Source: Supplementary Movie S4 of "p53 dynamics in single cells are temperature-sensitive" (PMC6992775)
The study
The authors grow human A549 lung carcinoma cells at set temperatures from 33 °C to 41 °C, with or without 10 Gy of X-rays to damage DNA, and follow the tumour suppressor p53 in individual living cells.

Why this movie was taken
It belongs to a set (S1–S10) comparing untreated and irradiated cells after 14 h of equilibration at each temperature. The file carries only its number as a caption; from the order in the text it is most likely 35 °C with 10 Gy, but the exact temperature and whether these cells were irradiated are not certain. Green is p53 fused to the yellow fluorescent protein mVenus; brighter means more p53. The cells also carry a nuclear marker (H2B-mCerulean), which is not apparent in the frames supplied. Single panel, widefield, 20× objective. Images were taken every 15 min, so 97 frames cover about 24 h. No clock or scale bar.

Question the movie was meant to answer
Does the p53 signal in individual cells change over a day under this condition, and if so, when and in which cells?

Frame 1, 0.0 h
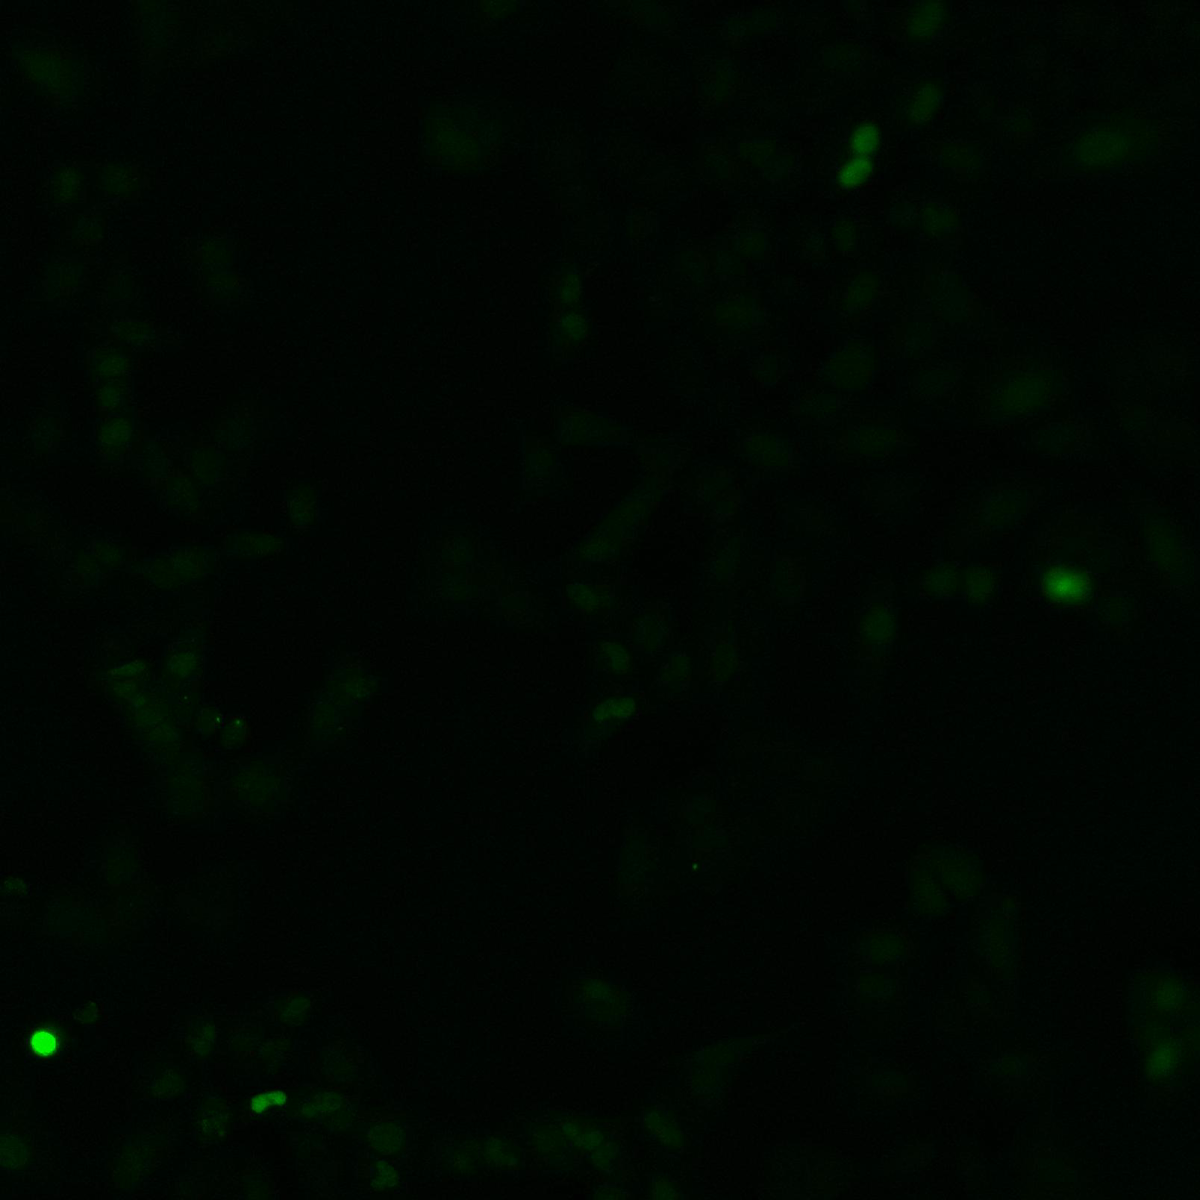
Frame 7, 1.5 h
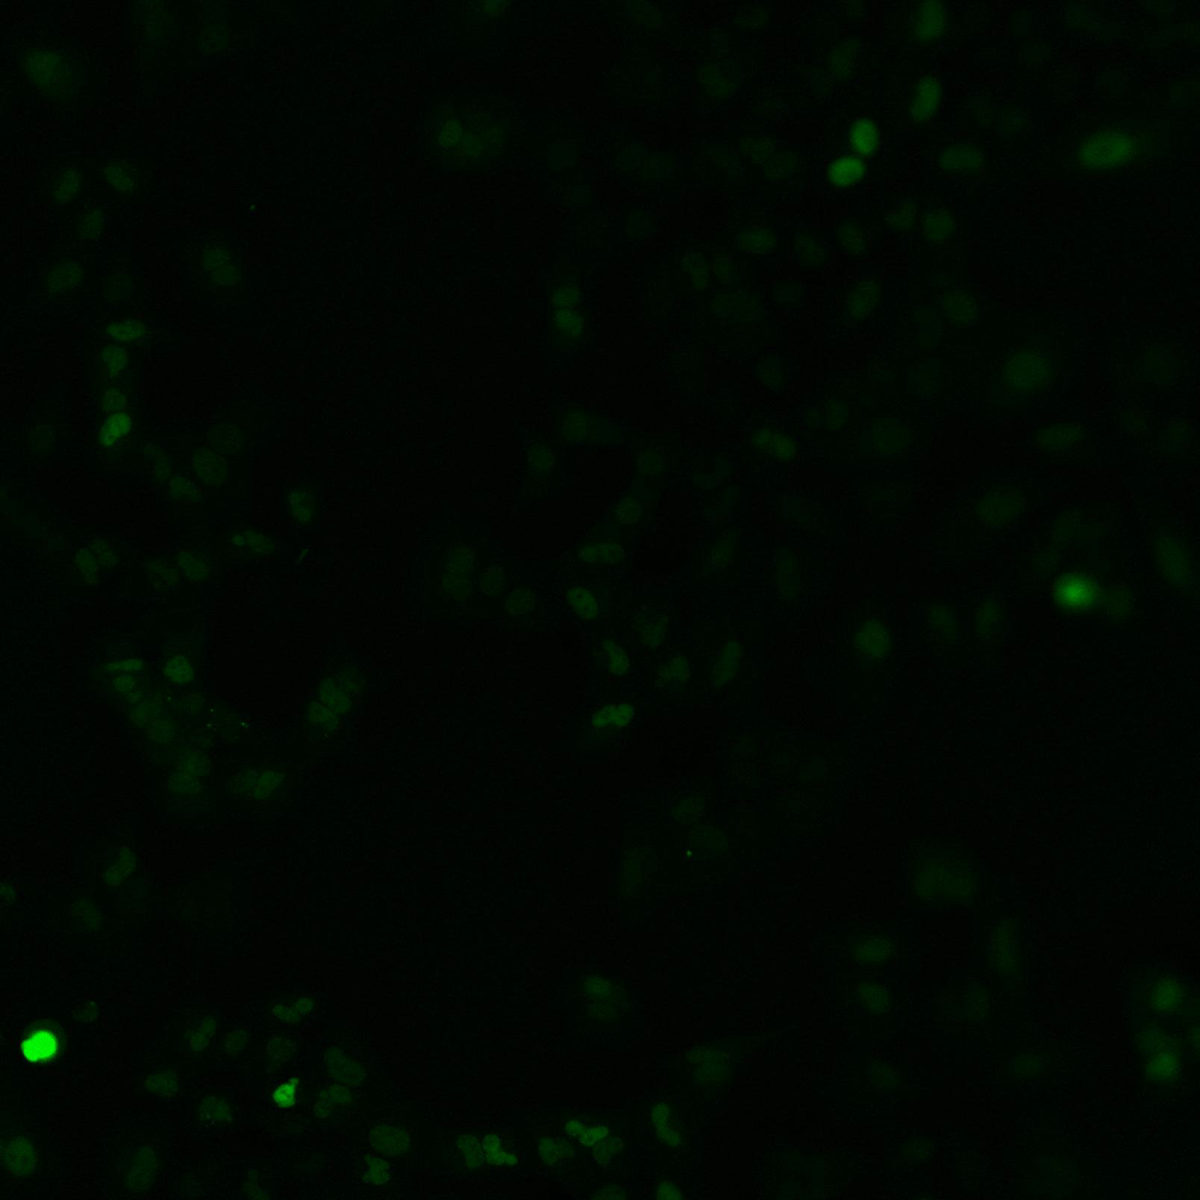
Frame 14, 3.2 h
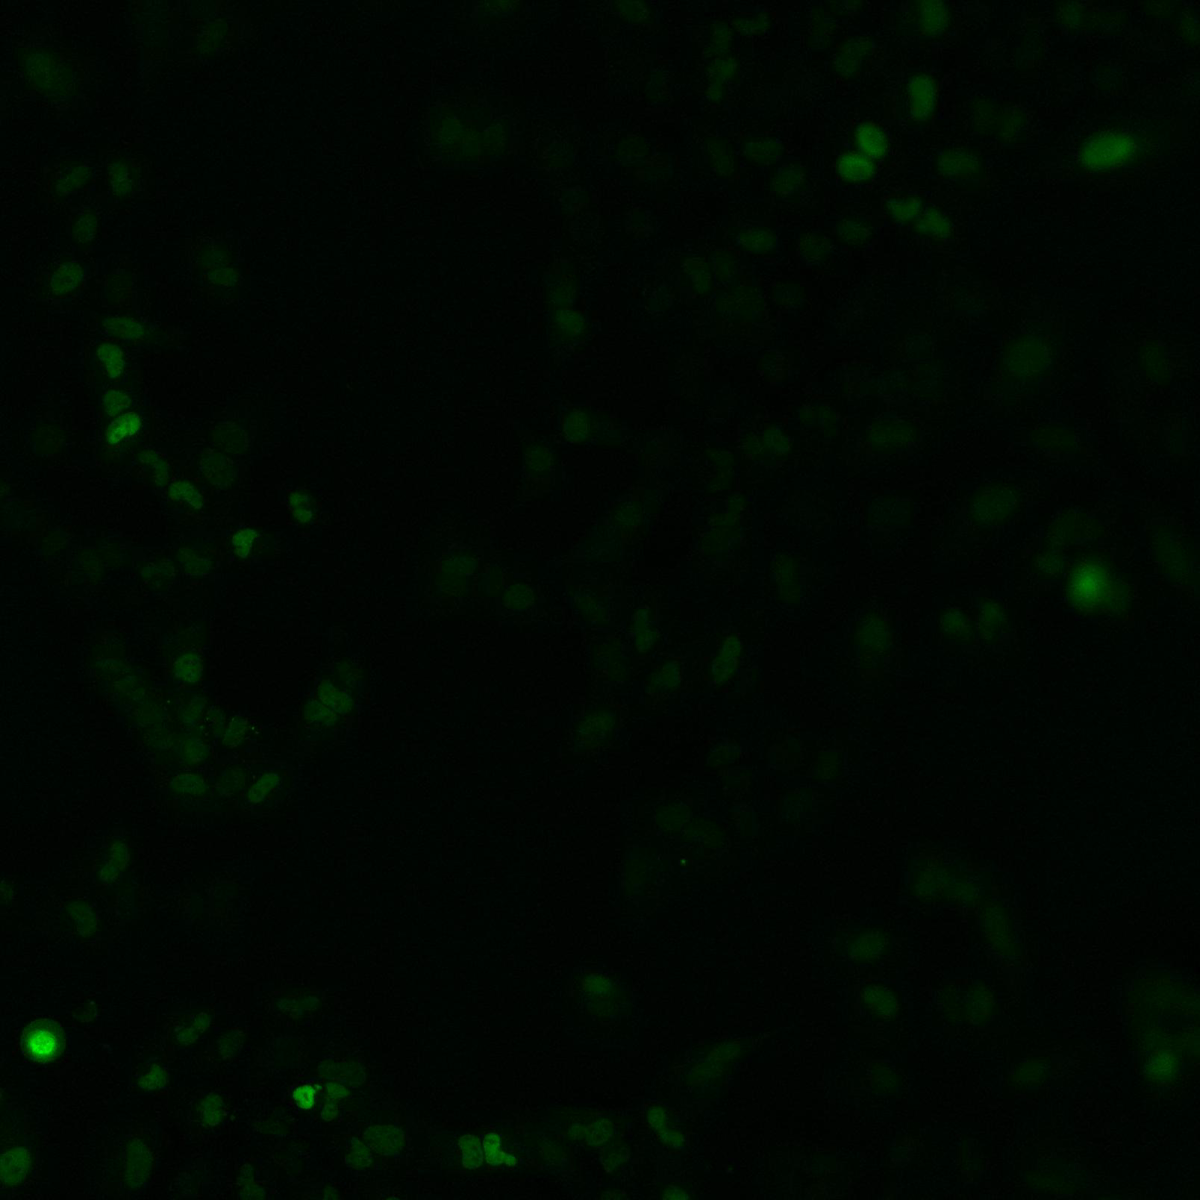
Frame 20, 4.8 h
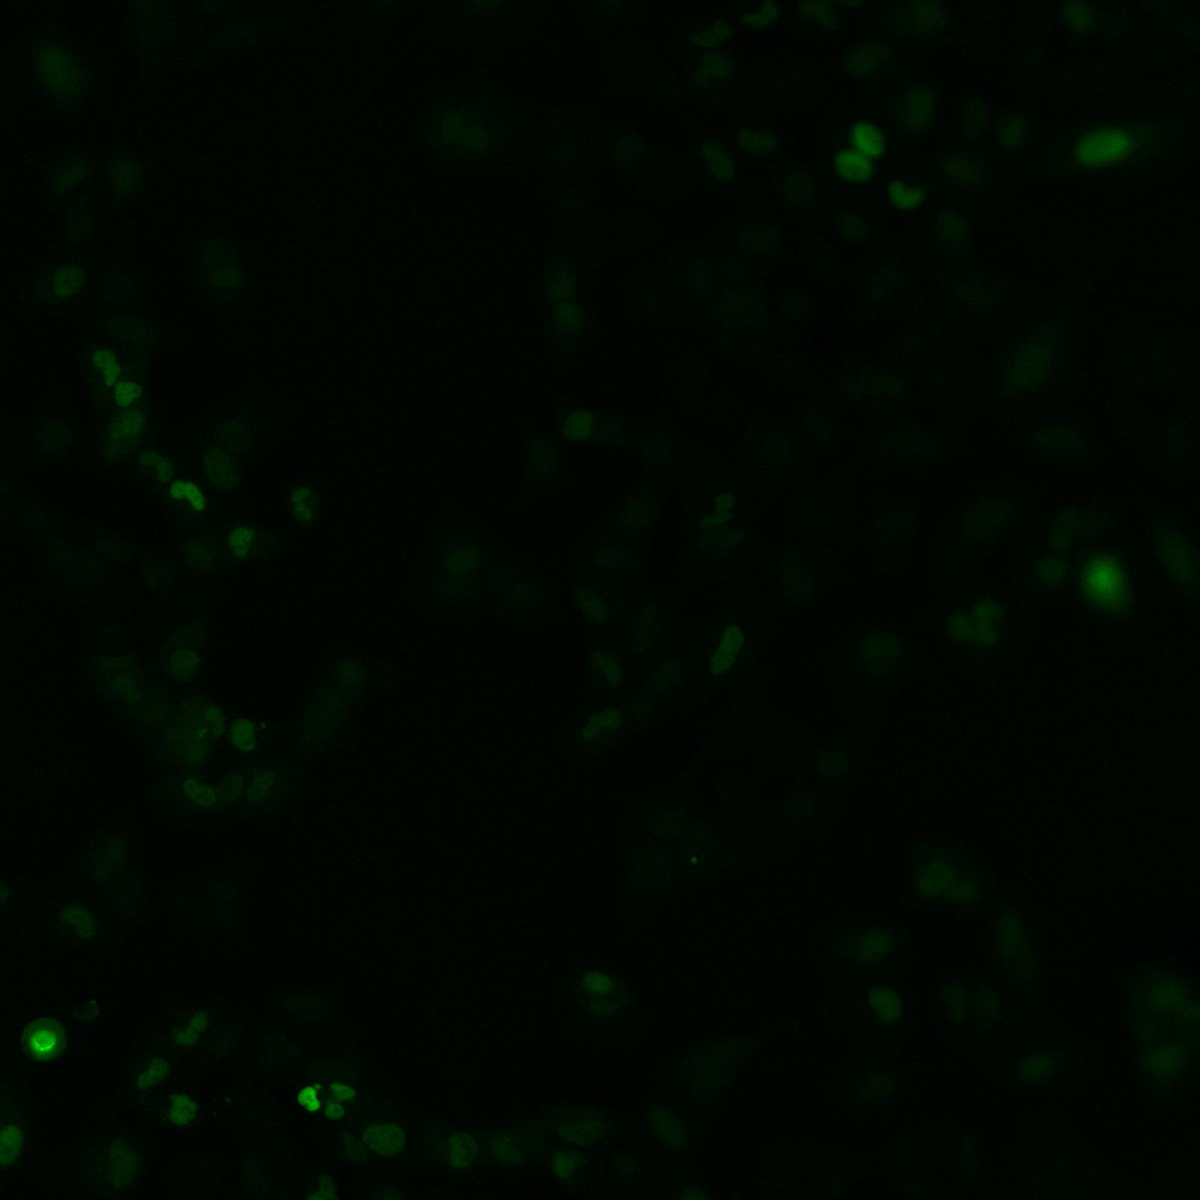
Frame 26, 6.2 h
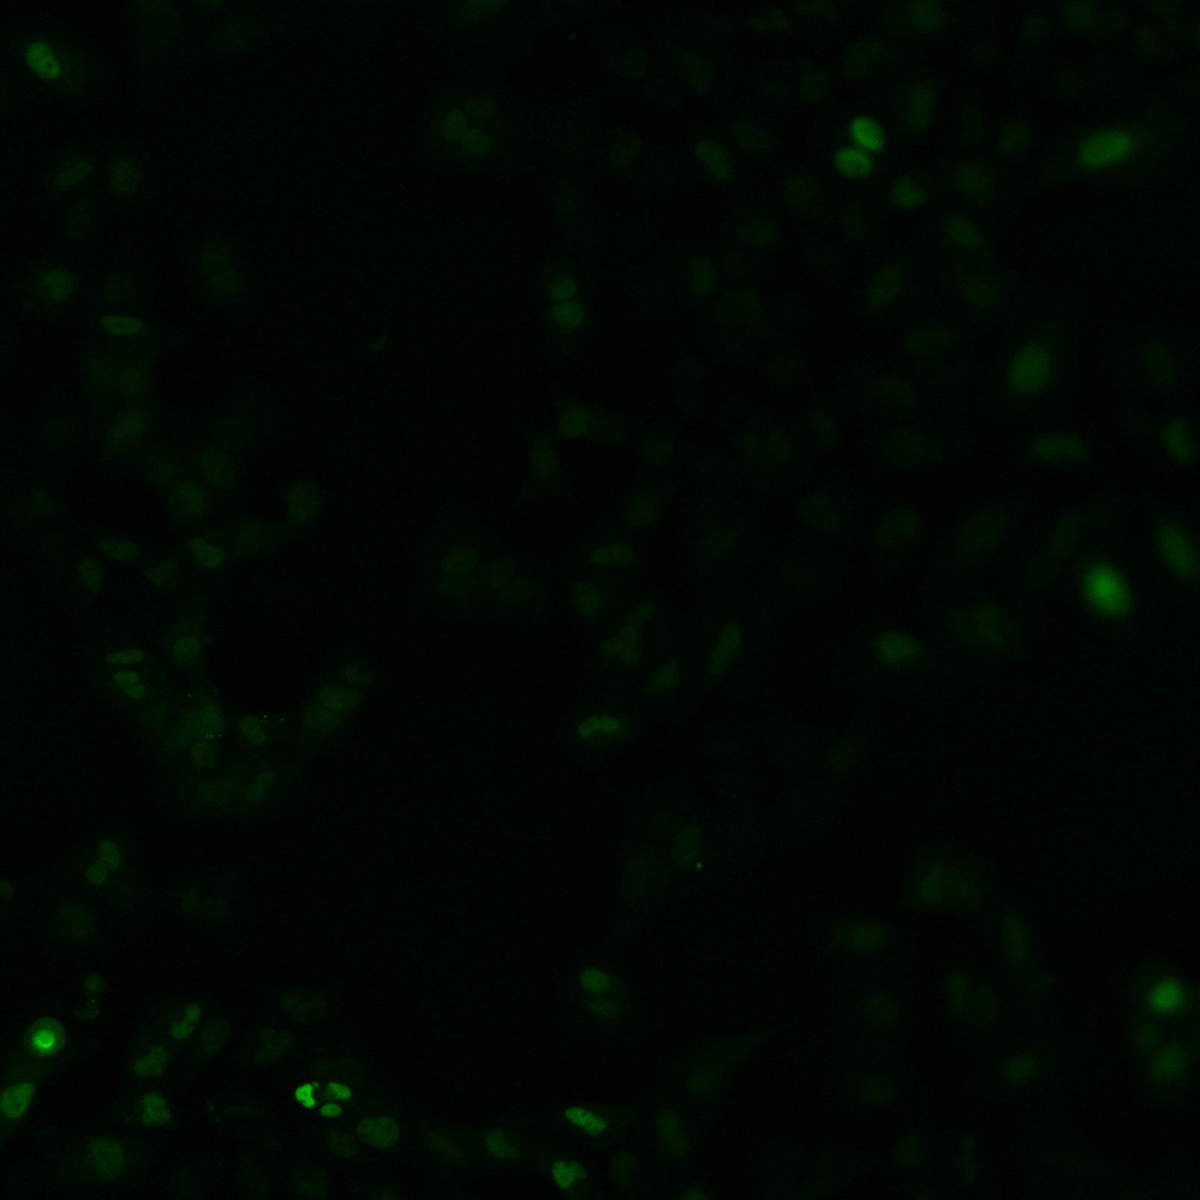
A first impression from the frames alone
Small mobile puncta persist for a day and end up within a faint round outline with a nucleus at its edge. The frames show a few sharp puncta among these nuclei at almost every sampled time from 0.0 h. They change arrangement, so they are not a fixed speck. From about 17.8 h, and clearly at 20.5-24.0 h, they lie inside a faint circular outline larger than a nucleus, with a nucleus against one side. The notes do not describe this. The puncta do not visibly follow the nuclear p53 pulses, so they are probably not nucleoplasmic p53. They could be autofluorescent lysosomes or lipofuscin, reporter trapped in lysosomes after debris uptake, or p53-mVenus aggregates. The outline could be a large vacuole, a senescent-like flattened cell or a cell-in-cell structure. All of these identities are inference.

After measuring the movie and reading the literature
Persistent glowing specks beside two cell nuclei
In one spot of one movie, a few tiny bright specks stay beside two neighbouring cell nuclei for a day, and the ring that later surrounds most of them looks like the ordinary edge of a cell rounding up, though what the specks and the ring are made of was not tested.

What cannot be settled comes first. These movies have no empty channel, lysosome dye, membrane dye or depth information, so the identity of the specks and of the ring is inference.

What is seen: in one region of this movie, three to eight tiny specks occur in all 97 frames. They are close to the resolution limit and move a few pixels per frame, so they are not dust. They lie beside two neighbouring nuclei from the first frame, so the day's p53 response did not create them. No single speck was followed through all 97 frames; the best track has 66 detections. Persistence therefore belongs to the group.

The ring is one case. A small loop above the right nucleus grows into an arc at about frames 52-67, a tail on the left is drawn in at 79-84, and a closed contour stands out at about 84-94. The interior reads about 7-8 grey levels, against 4 in the cell-free gap and 8 in nearby tissue. It looks like cytoplasm bounded by a cell edge. A brighter rim is faint and missing in one of six frames profiled. A dark pocket near the top could be a vacuole or a hole. At least one speck stays outside. The two nuclei show different p53 levels at the same time, which favours two cells, but the left nucleus is blurred at about frames 41-46 and was followed by hand, and one group of specks passes from the left nucleus to the edge of the right. Which cell owns the specks and the ring is open.

One result counts against simple autofluorescence. Speck brightness correlates with the right nucleus in 6 of 12 tracks, with the left in 2 of 12, and negatively in 1 of 12. Shared fading or overlap with the nucleus may explain this, but reporter inside the specks is not excluded.

Compact long-lived spots occur in five of five other movies opened, including two without the early p53 pulse. They were not sorted by type and some are debris; one speck beside a nucleus was confirmed by eye in S3.

The parts of the paper read, its five main figures, the supplement text and Supplementary Fig 6 do not mention specks or rings; Supplementary Figs 1-5 were read as legends only. Lysosomal autofluorescent granules are known. I judge this most likely ordinary and of low interest.

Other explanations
1) p53-mVenus inside lysosomes or autolysosomes, by self-digestion or debris uptake (about 25%). For: 6 of 12 tracks correlate with R's nuclear p53; dying bright cells are in the field. Against: spots exist at frame 1, no uptake seen, and GFP is efficiently degraded and quenched in mammalian lysosomes (PMC9385206; mVenus not tested there). 
2) Cytoplasmic p53-mVenus aggregates (about 12%). For: the same correlations. Against: signs vary between tracks (-0.62 to 0.67). Not excluded. 
3) Cell-in-cell structure (about 10%). For: round contour with nuclei at its edge. Against: no inner round body with its own nucleus and no clear crescent nucleus, by eye in widefield. Not tested with a membrane marker. 
4) Large vacuole (about 7%). For: a dark pocket with minimum 1.1-3.1 against gap 4.1-4.4 in 8 of 8 frames checked, though the search box may include outside pixels and a minimum is biased low. Against: most of the interior is at cytoplasm level. 
5) Senescent flattened cell (about 3%): the body contracts rather than spreads. 
6) Dust, hot pixels, codec noise: excluded for the puncta by movement and presence in 97 of 97 frames; codec blocks do limit the faint rim.

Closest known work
Nearest opened: PMC11249248 (passages): lipofuscin, typically lysosomal, is autofluorescent in the GFP channel; it cites reports of lipofuscin in gamma-irradiation-induced senescence and cancer lines. Same: granular green signal in cultured cells. Differs: fibroblasts after 6 days of treatment and long exposure; it notes that such signal is often too weak to detect in cultured cells, which counts against an easy match. Left as new: nothing beyond one unexplained example in A549 p53-mVenus cells. 
Others opened at passages: PMC9385206, GFP degraded and quenched in lysosomes; PMC3349707, punctate cytoplasmic 'p53' antibody signal that is P-bodies, not a fusion protein; PMC6695441, cell-in-cell criteria, not seen met here. Not opened, leads only: PMC5505699, PMC12218370.

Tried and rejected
Fixed camera speck: rejected by movement. Puncta independent of p53: not supported; 6 of 12 tracks correlate with R, 2 of 12 with L, 1 of 12 negatively. Radiation-only spots: rejected in the sense that S1 and S3 also have persistent spots; no rate comparison is claimed, as fields and display scaling may differ. Outline as an empty giant vacuole: disfavoured. Bright membrane rim: weak and absent in frame 94. First loading script failed, rerun.

